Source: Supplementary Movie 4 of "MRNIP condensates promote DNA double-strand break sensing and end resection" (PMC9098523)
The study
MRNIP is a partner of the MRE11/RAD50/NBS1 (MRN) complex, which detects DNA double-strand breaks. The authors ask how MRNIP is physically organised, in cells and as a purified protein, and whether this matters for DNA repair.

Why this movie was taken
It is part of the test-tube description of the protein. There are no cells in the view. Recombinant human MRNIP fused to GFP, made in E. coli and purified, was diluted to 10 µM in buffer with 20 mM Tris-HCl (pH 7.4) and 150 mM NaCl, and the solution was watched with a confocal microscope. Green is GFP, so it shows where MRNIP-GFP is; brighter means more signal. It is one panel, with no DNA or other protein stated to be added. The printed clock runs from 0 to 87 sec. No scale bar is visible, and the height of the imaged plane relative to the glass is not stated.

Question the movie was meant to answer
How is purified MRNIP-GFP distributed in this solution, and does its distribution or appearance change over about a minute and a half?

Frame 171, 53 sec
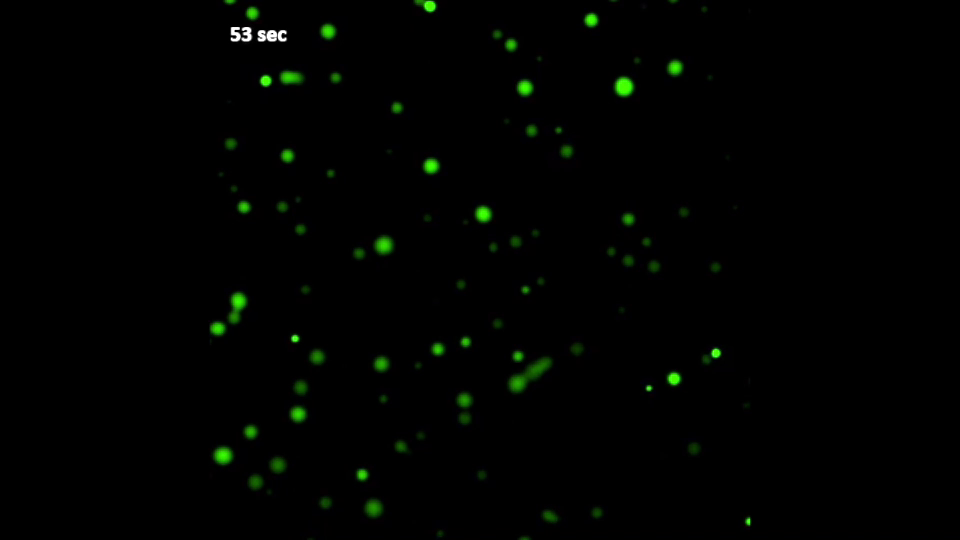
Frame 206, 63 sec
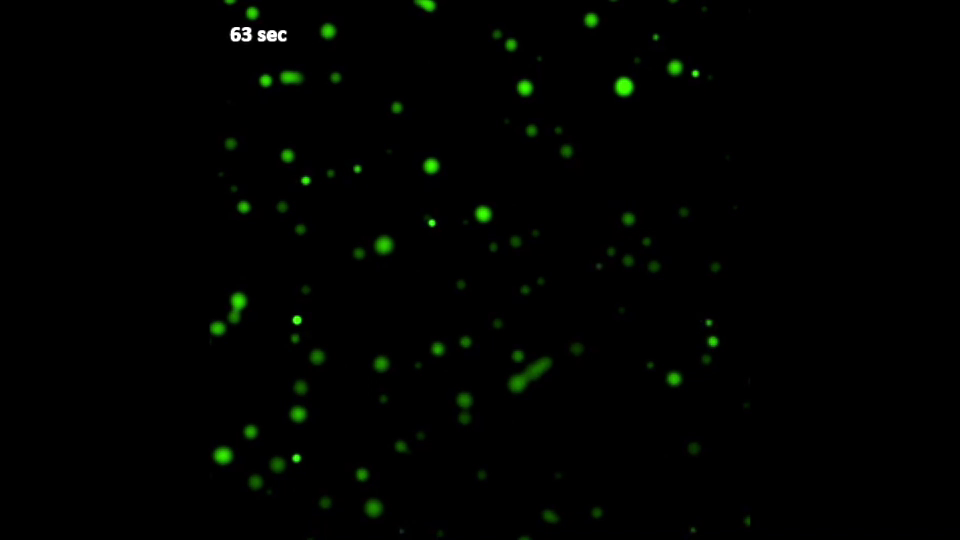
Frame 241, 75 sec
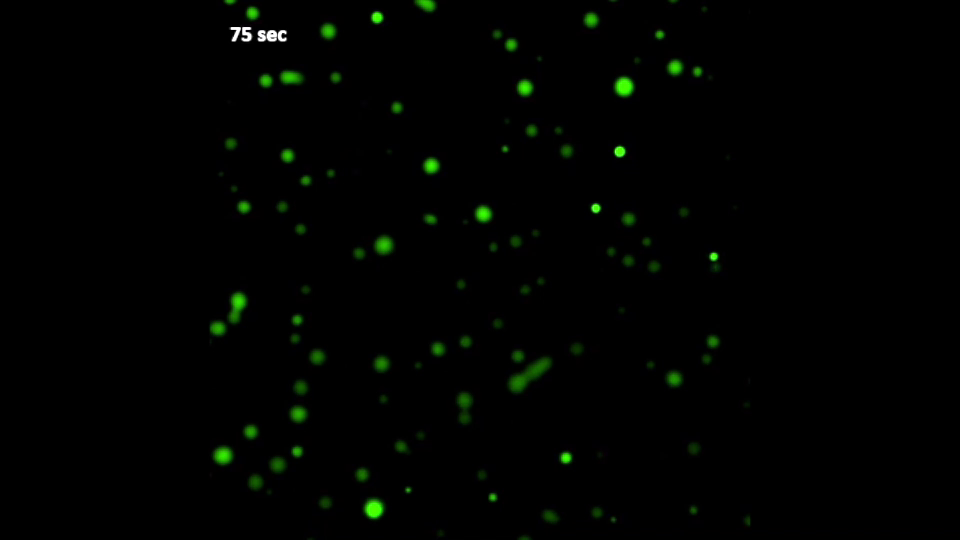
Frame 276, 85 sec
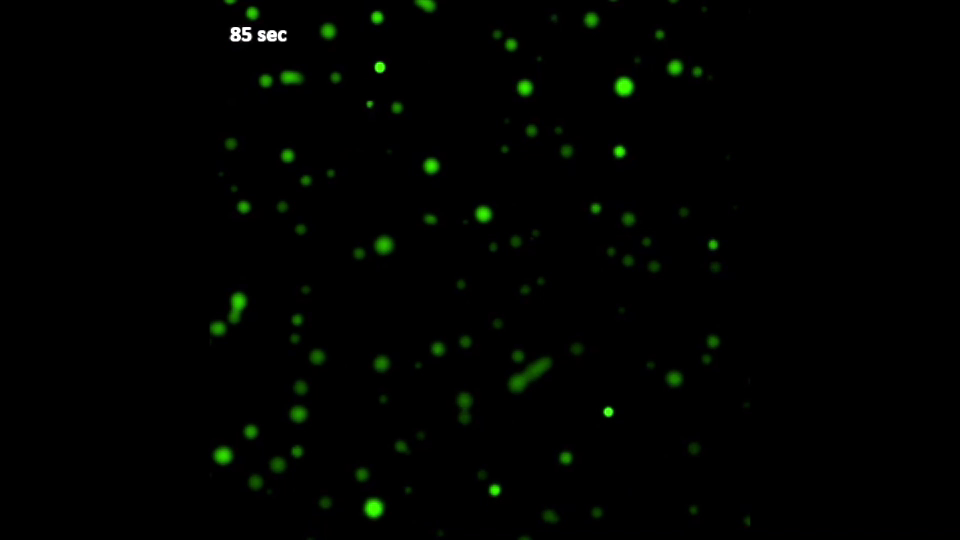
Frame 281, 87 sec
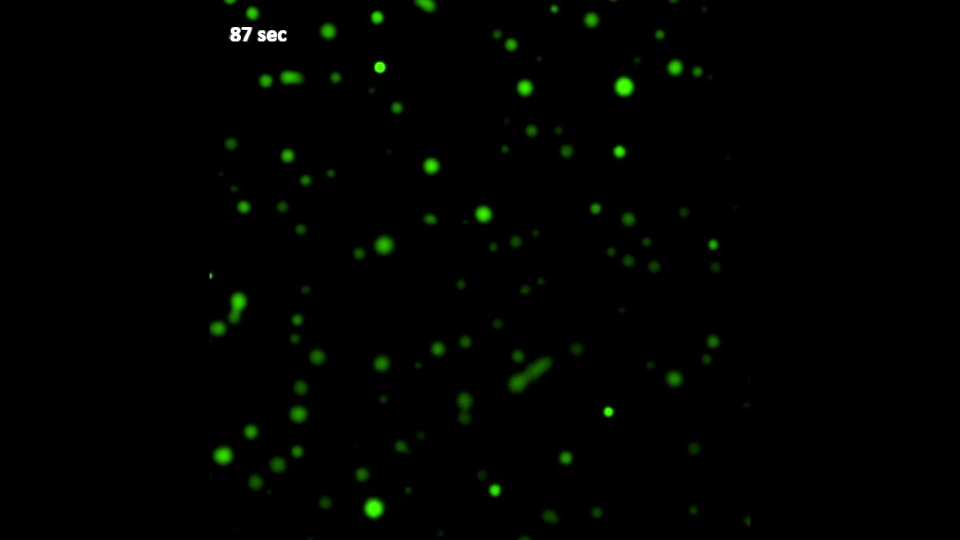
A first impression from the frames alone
A droplet settled for over a minute still takes in a large arrival and looks round within seconds, while rods of similar age do not round up. By about 69 sec a bright spot sits at the edge of a long-settled, dimmed body. By 75 sec the composite is one bright, round, slightly wider body, and it stays so to 87 sec. If this is true fusion, MRNIP-GFP settled for at least 70 sec is still fluid enough to merge and round in about 5 sec. That argues against general ageing or hardening as the reason the rods stay elongated, and favours pinning of the rods at the glass. It also implies that the dimming of settled bodies is at least partly geometric, because the whole host regains brightness. The caveat is that an arrival sitting centrally on top of a flattened host could look the same from above.

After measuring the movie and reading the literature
Old settled protein droplet probably still merges
A purified-protein droplet that had sat on the glass for over a minute was hit by a new droplet whose bright material moved to its centre within seconds, as merging predicts, but this does not settle why droplets that joined side by side stay elongated.

No z-stack, two-colour or FRAP test is available, and the product is saturated, so fusion here is inferred from motion and shape.

The event is real. Host A is on the glass at time zero, dims from 244 to 136, and is approached from below at 68-69 s. From 70 s a saturated disc appears inside its footprint, grows, and moves to the centre: 4.1 px off at 71 s, 1.3 px at 75 s, 0.4 px at the end. Two comparisons support merging. Real landings added to the host image at a fixed offset, clipped like the movie, keep their offset (about 4.5 px). And of 13 comparison landings, 12 moved at most 0.32 px and one 0.67 px in the late window where A moved 2.0 px. Against this, landings can drift several pixels while coming down, though they stop within about 7 frames, and the radial profile alone is nearly matched by simple overlap.

A is the only hit found on a droplet settled for over a minute (1 of 1). Three hits on other hosts were found. B centres and leaves no inner disc. G begins as an edge contact of aspect ratio 1.46 and is 1.11 eight frames later and 1.07 by frame 120, which is true rounding. F, on a tiny body, stays elongated at 1.33. So 3 of 4 behave as fluid mergers. I put coalescence in A at about 80%.

What this says about the rods is weaker. A was already at 1.09 when the arrival came overhead, so it is a poor test of rounding; G is better. Rod C filled its neck in about 5 s but only went from 1.95 to 1.73, which fits a fluid body with an edge stuck to the glass. Pinning is about 65% likely and untested; later hardening of the rods is not excluded. G also shows that contact at the edge does not by itself make a rod. Settled time is not material age either, since the Methods describe 10 min incubation before the sample goes on glass.

The claim that regained brightness shows geometric dimming fails, because the arrival brings unbleached GFP.

The source paper already reports in vitro fusion and internal recovery (Fig. 2l,m and Supp. Fig. 4i-k, viewed), and Movie 5 shows slow side-on rounding. The nearest outside paper opened, PMC10586374, already describes immobilised protein droplets and pinning that distorts sessile fusion. What is left is small: one MRNIP-GFP droplet settled for at least 68 s, and two younger ones, taking in arrivals within seconds.

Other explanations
(1) Stacked, unfused bodies: about 12%. For: viewed from above; profile nearly additive. Against: the fixed-offset null keeps its offset while A falls to 0.4 px. (2) Arrival still drifting or sinking and centred by chance: about 8%. For: centring continues the approach direction; landings drift by several px before they stop. Against: A kept moving for over 20 frames where 11 controls were at most 0.37 px from their final position by the 7th frame; A, B and G all stopped near the centre. (3) Rods stay elongated because they harden: about 25%, not excluded, since no rod received a test hit. For: C slows after neck filling. Against: hosts A, B and G still accept material. Settled time is not material age: Methods give 10 min at 20 C before pipetting onto glass, if that protocol was used here. (4) 'Regained brightness implies geometric dimming' does not follow: the arrival brings unbleached GFP, fused or not. Bleaching, spreading and sinking are not separated (50 bodies kept a median 0.70 of their level, frames 60 to 210, no trend with position, size or brightness).

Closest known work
Nearest opened: PMC9098523 (source; passages, Fig. 2, Supp. Fig. 4): same protein, in vitro fusion and FRAP; differs in not treating hits on settled droplets or settled age. PMC10586374 (opened, passages): protein droplets wet and are immobilised on coated glass, and pinning distorts fusion kinetics of sessile droplets; same mechanism proposed for rods, other proteins. PMC8924231 (opened, passages): simulations where hardening faster than fusion gives aspherical condensates; the rival for rods, no surface. PMC6215329 (opened, passages): assay guide noting settling, surface coating and time-dependent material change. PMC8514506 (search summary only): fusion time and shear relaxation. Left as new: only that one MRNIP-GFP droplet settled for at least 68 s, and two younger ones, took in arrivals in seconds.

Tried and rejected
Intensity balance: rejected, core clipped at 255. Radial stacking model: close, not decisive; replaced by the fixed-offset null. My first reading that landing inside or beside the footprint decides the outline: dropped, because edge contact G rounded and F did not. My first control count was wrong; the correct count is 12 of 13 landings at 0.10-0.32 px and one at 0.67 px. First arrival search failed, rerun; the list is incomplete (one body per place, so F was found). Dimming versus position, size, brightness: no trend. PMC12291466 opened: not this event.

